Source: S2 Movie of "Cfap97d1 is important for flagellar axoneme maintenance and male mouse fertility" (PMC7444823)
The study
The authors ask what Cfap97d1, a poorly characterised member of the cilia and flagella associated 97 gene family, does in male mice. They use two independently made knockout lines and examine fertility, sperm movement and flagellar structure.

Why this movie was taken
It is part of the analysis of the flagellar beat. It shows one tethered sperm cell from the cauda epididymis of a homozygous knockout male (Cfap97d1 KOMP-/-); a companion movie shows a heterozygous control. Sperm were incubated in HTF medium with bovine serum albumin (capacitating conditions) and filmed on a Zeiss Axio Observer with a high-speed camera at 200 frames per second, so about 5 ms per frame; the 400 frames would cover about 2 s, played in slow motion. Single greyscale panel, bright cell on a dark background; no fluorescent marker is mentioned and the contrast method is not stated. No clock is printed. Scale bar 50 µm.

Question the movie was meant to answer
How does the flagellum of a tethered knockout sperm cell move, and what shapes does it take over time?

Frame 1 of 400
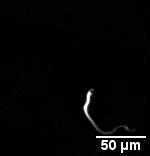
This is a single mouse sperm cell, held in place so that the work of its tail can be read from its shape. Its motor is the axoneme, nine doublet microtubules around a central pair. Dynein arms slide neighbouring doublets using ATP, and because the doublets are anchored at the base and linked to each other, sliding becomes bending. Normally dyneins on opposite sides of the axoneme alternate, and bends form near the head and travel to the tip. Outer dense fibres stiffen the tail, mitochondria wrap the midpiece, and a fibrous sheath surrounds the principal piece. The movie asks whether a flagellum built without Cfap97d1 can still start, reverse and propagate bends under capacitating conditions.

Here the curved tip at one end is probably the hooked head, followed by a thick, bright stretch that fits head plus midpiece, then the thinner principal piece. The tail holds a broad curve to one side through the midpiece and proximal principal piece, with an opposite bend further out, so it was assembled well enough to carry bends of both directions. Only about 80–85 µm is traceable, short of the usual 120 µm or so; the end probably fades or leaves focus. One frame cannot distinguish a travelling wave from a fixed curvature.

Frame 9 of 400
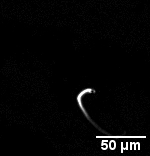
The knockout axoneme is actively beating, so the shape in the first frame was not a fixed curvature: dyneins are producing, reversing and passing on bends. Over about 40 ms the midpiece bend deepens in one direction. A slight counter-bend behind the head disappears, and the midpiece becomes a smooth C that turns the head, which pivots almost in place at what is probably the tether. The bend's apex stays roughly 20 µm from the head tip, so here it is growing rather than travelling.

The principal piece works faster. Midway through the interval an opposite bend appears along it, and about 10 ms later a similar bend sits near the tip, which fits tipward propagation. The distal arch nearly repeats after about six frames, or 30 ms, while the midpiece has not reversed. That would be fast for mouse sperm, so I hold the rate loosely. The scale bar hides part of the tail, adding to the apparent shortness. Dynein switching therefore operates distally without Cfap97d1; whether the midpiece reverses is still open.

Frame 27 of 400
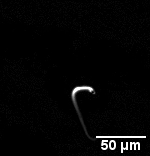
The midpiece relaxes and then bends again to the same side, so the beat in this knockout cell is strongly one-sided. About 30 ms in, the stretch behind the head straightens, with at most a slight counter-bend. By 15 ms later the C has returned, and it then tightens near the head, turning the head inward, before its apex spreads tailward to roughly 25 µm. Proximal dyneins can therefore disengage and briefly oppose the bend, but they do not carry the midpiece across to the other side. Calcium-driven asymmetry during capacitation could cause this, as could unequal sliding across an altered axoneme; this cell alone cannot separate them.

Propagation itself works, and fast. One bend of the same direction as the C moves from about 48 to 73 µm along the tail in 20 ms, roughly 1.3 µm/ms, with a clear opposite arch tipward of it; a following one goes from about 35 to 61 µm in some 10 ms. Three such bends pass the middle of the tail within about 25 ms, so distal dyneins switch several times while the midpiece makes one slow swing. The distal tail then slips partly from view, behind the scale bar and probably also out of plane.

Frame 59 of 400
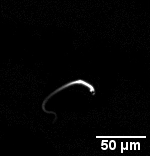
The knockout flagellum now runs a faster beat on top of a slowly changing curve. Over about 160 ms the strong one-sided bend opens from a hook folded back beside the head into a shallower arch, carrying the principal piece outward. The cell also turns on its tether: the head swings back and forth through 25–35° and ends about 30° further round, with the convex side of the bend leading. The imbalance between opposing dyneins has probably eased, perhaps through changing calcium, though nothing here measures it.

Within this trend the midpiece still cycles. It curls at about 25–30 ms and again at about 100 ms, and between and after these curls the stretch behind the head straightens or counter-bends slightly. Proximal dyneins therefore keep reversing locally, but the main bend, about 18–25 µm from the head tip, still never crosses over, sometimes narrowing to an angular kink.

The principal piece forms bends in both directions, ending in a tight S near the tip. The same-direction bends run from about 45–50 µm to the tip in some 20–25 ms, at roughly 1.0–1.3 µm/ms, so distal switching is much quicker than the midpiece cycle. Passing bright spots suggest out-of-plane motion.

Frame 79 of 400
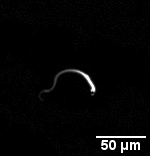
The knockout midpiece now reverses more clearly than before. It first curls for about 25 ms, turning the head inward by almost 30°; then for roughly 55 ms a distinct counter-bend lies just behind the head, giving the thick stretch an S shape and turning the head back outward on its tether. By the end this counter-bend has gone and the midpiece is starting to curl again. The proximal dyneins thus switch sides and produce real opposing curvature, but only locally; the main bend beyond never crosses over, so the one-sided bias persists.

During the counter-bend a same-direction bend travels from about 37 to 71 µm in 25 ms, close to 1.4 µm/ms, confirming tipward propagation. When the counter-bend is lost, the main bend broadens from about 20 to 26 µm and then into a broad arch centred about 35 µm from the head, with an opposite bend of nearly 90° further out. The midpiece bend therefore probably starts to leave as a wave when the proximal dyneins switch back. Brief bright spots on the distal tail probably mark segments tilting out of plane.

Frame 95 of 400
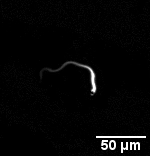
The knockout sperm re-forms its one-sided proximal bend and then holds it while the principal piece keeps beating. Within about 15 ms the broad arch gives way, through a brief C, to a tight, nearly right-angled bend about 20 µm from the head tip, probably in the distal midpiece. For the next 65 ms or so this bend stays within about 20–25 µm of the head tip. A shallow counter-bend returns behind the head and lingers for about 45 ms, too weak to reverse the main bend, so the head hardly turns. Proximal dyneins are probably biased toward one side, though passive stiffness or damaged doublet links could also hold this shape.

Beyond it, the principal piece changes from nearly straight to a distal S, then to several alternating bends ending in another same-direction curve near the tip. Distal dyneins therefore still switch sides while the midpiece is nearly stationary. Same-direction bends first become distinct about 40–50 µm from the head and run tipward, one from about 46 to 70 µm in 15 ms, so the held bend does not block wave travel. Bright distal spots again suggest out-of-plane motion.

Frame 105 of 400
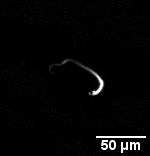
The knockout midpiece leaves its held posture and rolls back into the deep one-sided C over about 50 ms. The counter-bend behind the head is lost within roughly 10 ms. Curvature then builds progressively through the stretch 10–20 µm from the head tip, turning the head inward by very roughly 60–70° while its tip stays almost in place, as expected of a pivot at the tether. Proximal dyneins have probably re-engaged on the favoured side. The held angular bend dissolves into this arc, so it was not a locked kink, which weakens my earlier suggestion of passive stiffness or damaged links.

The proximal principal piece meanwhile straightens, and a same-direction bend travels from about 40 to 60 µm from the head within about 15 ms, sharpening as it goes. An opposite bend follows on its tipward side. The axoneme therefore passes waves tipward while the midpiece curls slowly, two timescales in one flagellum. Whether that travelling bend began in the midpiece cannot be resolved.

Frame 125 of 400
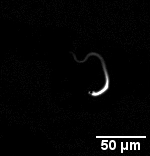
The knockout midpiece leaves the deep C and curls again over about 100 ms, though only one side of the swing develops fully. The C holds for roughly 40 ms. The stretch behind the head then straightens within about 20 ms, is nearly straight or very slightly counter-bent at 60–70 ms, and re-curls over the last 30 ms or so, not yet as deeply as before. The head pivots about 25° outward and then back inward at the tether. Proximal dyneins therefore alternate, with the release at least as quick as the return. One swing of this length suggests very roughly 10 Hz locally, but the earlier held posture argues against a regular rhythm.

The main bend still never reverses; its apex stays about 16–25 µm from the head tip. As the midpiece straightens, its tailward shoulder moves out: a bend at about 38 µm reaches 71 µm 25 ms later. Other same-direction bends do the same, one from about 46 to 73 µm in 15–20 ms, with opposite bends between them. Waves follow one another about every 15–20 ms and travel at roughly 1.3–1.7 µm/ms, so the principal piece completes several beats within one midpiece swing.

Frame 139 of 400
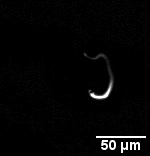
The knockout midpiece deepens its one-sided C throughout this 70 ms, while the principal piece runs about three quick beats beyond it. Curvature spreads headward from the angular bend about 20 µm from the head tip until the midpiece forms a rounded U, turning the head nearly 40° farther inward at its tether. This curl never reverses, so proximal dyneins probably stay biased to one side, with slow sliding building up.

Beyond it, a same-direction bend appears again and again at about 32–36 µm, just past the C, grows sharper and runs to about 70 µm within 25–35 ms, at roughly 1.3 µm/ms, with an opposite bend behind it. Each new bend leaves while its predecessor is still near the tip. The shapes repeat about every 20–25 ms, or 40–50 Hz if frames are 5 ms apart. Waves therefore start at the tailward edge of a midpiece that is itself only slowly curling, and distal dynein switching can cycle without midpiece reversal.

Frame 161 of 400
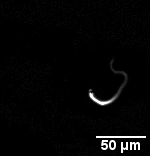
The knockout midpiece tightens its deep C, then releases it, straightens and curls again, while the main bend about 20 µm from the head tip never reverses. During the first 55–60 ms the C is held and becomes slightly tighter, and the head turns a further 30° inward as the whole cell rotates round its tether, the convex side of the bend leading. The stretch behind the head then straightens within about 25 ms and is nearly straight, with at most a shallow counter-bend, about 80–90 ms in. A smooth C returns within the last 20 ms. Proximal dyneins probably let go again, but too weakly or briefly to carry the whole midpiece across.

Waves keep leaving the C during the hold, passing the middle of the tail about every 20 ms at roughly 1.3–1.6 µm/ms; the distal S looks similar at intervals because it repeats. When the midpiece re-curls, the old main bend itself moves off tipward: its apex goes from about 21 to 31, 46 and 54 µm in some 20 ms, with an opposite bend following. A midpiece bend is thus passed into the principal piece as a wave, and the next C forms behind it.

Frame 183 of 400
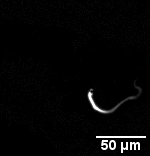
The knockout midpiece runs another one-sided cycle, but this time its main bend spreads tailward. The C gives way within 25 ms to a nearly straight or shallowly counter-bent stretch behind the head, which makes an S and lasts about 55 ms. It is lost within the next 15 ms, and a new C then curls the head inward by almost 30°. Proximal dyneins thus oppose the bend for longer than last time, yet still do not reverse it. As the counter-bend ends, the main bend, tight at about 20 µm from the head, moves through 33 and 47 µm to about 67 µm within 25 ms, so it leaves the midpiece as a travelling wave just as the new C forms behind it.

Farther out, earlier bends are already travelling. One same-direction bend goes from about 46 to 77 µm in 25 ms and another from about 42 to 72 µm in 20 ms, both near 1.3–1.5 µm/ms, with opposite bends between them. Successive bends follow about every 15–30 ms. Tipward propagation is therefore intact and much faster than the midpiece cycle.

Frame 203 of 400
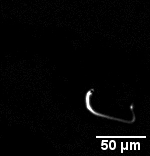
The knockout midpiece completes another one-sided cycle: it straightens, holds a shallow counter-bend behind the head from roughly 30 to 65 ms, loses it gradually, then snaps back into a C within the last 15 ms, turning the head inward. The last three returns to the C begin 100–110 ms apart, so a proximal rhythm near 10 Hz now looks more regular than I suggested earlier. Proximal dyneins probably switch repeatedly but are strongly weighted toward one side, as the main bend still does not reverse.

That main bend alternates between a tight curve about 20 µm from the head tip and a broad one reaching about 40 µm, and its tailward shoulder feeds new bends into the principal piece. One same-direction bend runs from about 31 to 54 µm in 15 ms, another from about 37 to 75 µm in 20 ms, and the last from about 39 to 71 µm in 30 ms as the C returns: tipward waves at roughly 1.0–2.0 µm/ms. They follow one another every 15–30 ms, several per midpiece cycle. The final bend is nearly right-angled, and the bright tip probably tilts out of plane.

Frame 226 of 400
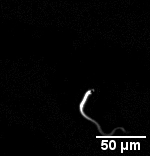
The knockout midpiece tightens its C for about 20 ms, then releases it and counter-bends, and this time is slow to re-curl. A counter-bend behind the head is clear by 40 ms, persists to about 95–100 ms, then flattens. At 115 ms the midpiece is nearly straight rather than curled again, so the 10 Hz proximal rhythm is less regular than I suggested last time. The main bend stays about 20–25 µm from the head tip without reversing, and the head barely turns while the counter-bend lasts.

The principal piece does not slow with it. One same-direction bend travels from about 39 to 66 µm in 20 ms, and later ones from 39 to 75 µm in 25 ms and from 42 to 74 µm in 25 ms, all near 1.3–1.5 µm/ms. New bends pass the middle of the tail about every 15–20 ms, so two or more occupy the tail at once and compress its end into an S, partly hidden by the scale bar. Distal dynein switching is therefore largely independent of how long the midpiece stays counter-bent.

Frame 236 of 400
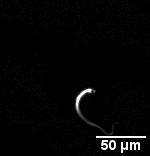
The knockout midpiece finally re-curls, gradually over about 50 ms rather than with its usual snap, while waves keep leaving the principal piece. The stretch behind the head goes from nearly straight to smoothly curved, turning the head about 30° inward at its tether, and the angular bend at 20 µm merges into one broad C. This return comes about 165 ms after the previous one, against 100–110 ms before, so proximal dyneins probably re-engage on the favoured side without a strict clock.

Beyond the C, a same-direction bend travels from about 38 to 61 µm within 15 ms. Another is then already at 35 µm and reaches about 67 µm some 25 ms later, sharpening as the tail thins, with an opposite bend ahead of it. Both emerge from the tailward shoulder of the main bend, so one-sided midpiece curvature does not prevent wave initiation.

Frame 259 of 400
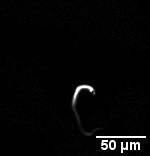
The knockout midpiece stays locked in its one-sided curl for this whole interval, about 115 ms, while the principal piece keeps passing waves. During the first 55 ms curvature builds behind the head, which turns roughly 40° further inward at its tether and then hardly moves. The main bend stays within about 20 µm of the head tip, and no counter-bend appears. Proximal dyneins are probably held on the favoured side, as in the earlier deepening C, so the local 10 Hz rhythm lapses again.

Early on, same-direction bends leave the shoulder of the C in quick succession: one travels from about 32 to 75 µm in 35 ms, another from about 34 to 74 µm in 25 ms, two or three bends sharing the tail at a time. They move at roughly 1.3–1.7 µm/ms and follow about every 15 ms. Once the C is fully formed the waves thin out to about one every 20–30 ms, though each still runs from about 36 µm past 60 µm within 15–20 ms. Distal waves thus continue without midpiece reversal, though the scale bar hides some of the tail.

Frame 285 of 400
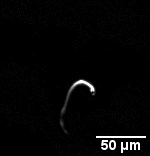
The knockout midpiece unlocks from its curl, straightens, re-curls and by the end is starting to loosen again. The stretch behind the head flattens over the first 30 ms or so and is nearly straight at 60–65 ms, with no clear counter-bend. By 85 ms it is curved again and the head has turned about 25° inward at its tether, a return about as quick as most earlier ones. Proximal dyneins can therefore briefly release the favoured side without driving real opposite curvature, and the main bend still never reverses.

Waves run throughout. Before the release, a same-direction bend travels from about 34 to 72 µm in 25 ms and the next from about 37 to 70 µm in 25 ms. As the midpiece re-curls, a broad bend separates at about 54 µm and reaches the tip in 20 ms; behind it others start near 36 µm, at the tailward shoulder of the C, and reach about 75 µm in 25–30 ms. Waves thus leave the edge of the midpiece at about 1.0–1.6 µm/ms, roughly every 15–20 ms, and are not tied one-to-one to its curls. Final bright patches probably mark out-of-plane tilt.

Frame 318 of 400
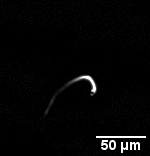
The knockout midpiece runs one more one-sided cycle and then holds its curl, while the principal piece loses most of its opposing curvature. At 30 ms the stretch behind the head is nearly straight and the main bend is angular, about 18 µm out. Curvature then builds for about 75 ms, turning the head roughly 50° inward at its tether, and this C persists until the last 10 ms, when it begins to open. Proximal dyneins have probably re-engaged on the favoured side, again without a reversal.

For the first 90 ms the tail carries alternating bends, with same-direction bends travelling from about 35–42 µm to 72–75 µm in 25–30 ms and following every 15–20 ms. At about 100 ms, as the C becomes deepest, these waves fade: the last S runs off the tip, the tail becomes a smooth arc of one direction, and only weak ripples pass along it for the rest of the interval. In earlier deep curls the tail kept forming an S, so distal opposing dyneins are now probably less active; out-of-plane bending of the faint tip could hide a small remainder.

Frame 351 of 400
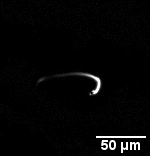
The knockout midpiece releases its curl once more and passes its bend into the principal piece, then curls deeply and stays curled. Within 25 ms the stretch behind the head straightens, and it stays nearly straight to about 50 ms with no clear counter-bend. As it re-curls, the main bend slides tailward from about 22 to 28, 35 and 43 µm within 15 ms and runs on to the tip. The C is back by 85 ms and tightens, turning the head roughly 60° inward at its tether. Proximal dyneins therefore let go of the favoured side but again drive no full reversal.

The release brings strong alternating bends back to the principal piece. Same-direction bends start at about 33–38 µm and reach 72–76 µm in 25–35 ms, near 1.3–1.6 µm/ms, following one another about every 20 ms with opposing curvature between them. The opposing dyneins thus still work, so their loss late in the previous curl was temporary. During the last 30 ms, with the C at its deepest, the waves fade again and the principal piece is nearly straight, with only a small bend near the tip. Deep curling may therefore suppress new distal bends, though the S coexisted with the early C.

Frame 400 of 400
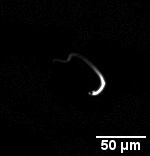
The knockout midpiece opens and re-curls twice, ending with a one-sided C. It opens partly by 65 ms, curls again by 120 ms and holds that C to about 180 ms, then lets go within 20 ms, is nearly straight at 200–205 ms and is back in the C at 245 ms, turning the head at its tether each time. The two openings are about 135 ms apart and the curls last longer than before, so the proximal rhythm has slowed to roughly 5–7 Hz. Proximal dyneins probably keep releasing and re-engaging the favoured side, as no full reversal occurs.

The principal piece beats in bursts tied to these openings. Around the first, same-direction bends run from about 34 to 73 µm in 30 ms, one every 15–20 ms. While the C is held, from about 135 to 205 ms, the tail is almost straight and waves nearly vanish. Soon after the second opening they return, one bend moving from about 41 to 76 µm in 30 ms with opposite bends around it. Sustained deep curling therefore seems to suppress distal waves late in the movie, although earlier deep curls did not.

Overall, this flagellum initiates and propagates bends, but its midpiece remains biased to one side. Whether losing Cfap97d1 causes that bias requires comparison with the heterozygote and more cells.

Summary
The flagellum of this knockout sperm is driven by dyneins sliding neighbouring axonemal doublets, with basal anchoring and interdoublet links turning sliding into bends. Over about 2 s (5 ms per frame) it never stops moving, but its two regions behave differently. The midpiece alternates between a deep C and a straighter or shallowly counter-bent shape. The curls are irregular, mostly 65–100 ms apart at first and 160–205 ms apart late on, with longer holds, for example of the counter-bent shape at 0.42–0.47 s and of the C at 1.2–1.3 s and 1.5–1.6 s. In every frame its main bend faces the same side, usually 16–25 µm from the head tip. Proximal dyneins are therefore probably biased to one side rather than inactive. The principal piece forms bends of both directions, and these travel tipward at about 1.3–1.5 µm/ms, one every 15–25 ms when active, roughly 40–60 Hz. They start about 30–40 µm from the head, at the tailward shoulder of the main bend; at several re-curls the main bend itself runs off as a wave. Late in the movie the waves fade while the C is held and return when it opens. The tip sometimes fades, probably by tilting out of plane.

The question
The flagellum moves with a strongly asymmetric, irregular beat: a one-sided midpiece curl that tightens and relaxes at about 5–15 Hz, plus much faster travelling, alternating bends in the principal piece, while the whole cell turns about one and a half times round its tether. Its shapes include a mild curve with a distal S (frame 1), a held right-angled bend with a shallow counter-bend behind the head (95), a U with a distal S (161), a hook with a long, nearly straight proximal principal piece (259), and a C with a sharp distal arch (400). In the heterozygous companion movie, the distal midpiece curvature reverses in every beat, large bends of both directions pass along the whole tail at about 0.9 µm/ms and about 8–19 Hz, and the cell sweeps a fan rather than a circle. The two cells therefore clearly differ, but with one cell per genotype the asymmetry cannot be attributed to Cfap97d1 loss.

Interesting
1. The whole cell rotates in one direction throughout, about 540° in 2 s, with the convex side of the main bend leading, and slows from about 340–350°/s to 165°/s. Each curl turns the head on and each release gives back less, about 820° against 240° in total. One-sided bending probably produces the torque; tethered human sperm also revolve when their beat is asymmetric [PMC5680276]. Rotation is certain, its cause is not. Comparing rotation with mean curvature in more cells would test it.

2. Slow midpiece curling and fast distal waves run at rates several-fold apart, whereas in the heterozygote one rhythm spans the tail. Tethered wild-type mouse sperm averaged about 7 Hz elsewhere [PMC8159377], so the distal rate is unusually high if the frame interval is right. Perhaps bends that cannot reverse in the midpiece leave the principal piece to oscillate by itself. The rates are well supported in this cell, the explanation is a guess. Curvature maps of more cells and demembranated tails could test it.

3. The main bend seems to face the side to which the head is displaced, perhaps the hook. Calcium entry through CatSper sustains an asymmetric waveform in hyperactivated mouse sperm [PMC2729922], so part of the bias may be physiological; in another tethered mouse study, however, the mean midpiece curve faced away from the hook [PMC8159377]. Confidence is low because the hook is barely resolved. Higher resolution, calcium imaging and CatSper inhibition in both genotypes could test it.

4. The main bend repeatedly becomes angular about 20 µm from the head tip. This could mark locally weak doublet links or a boundary in dynein activity. Recurrence is fairly certain, the cause is not. Passive bending of demembranated tails and serial electron microscopy could distinguish these.

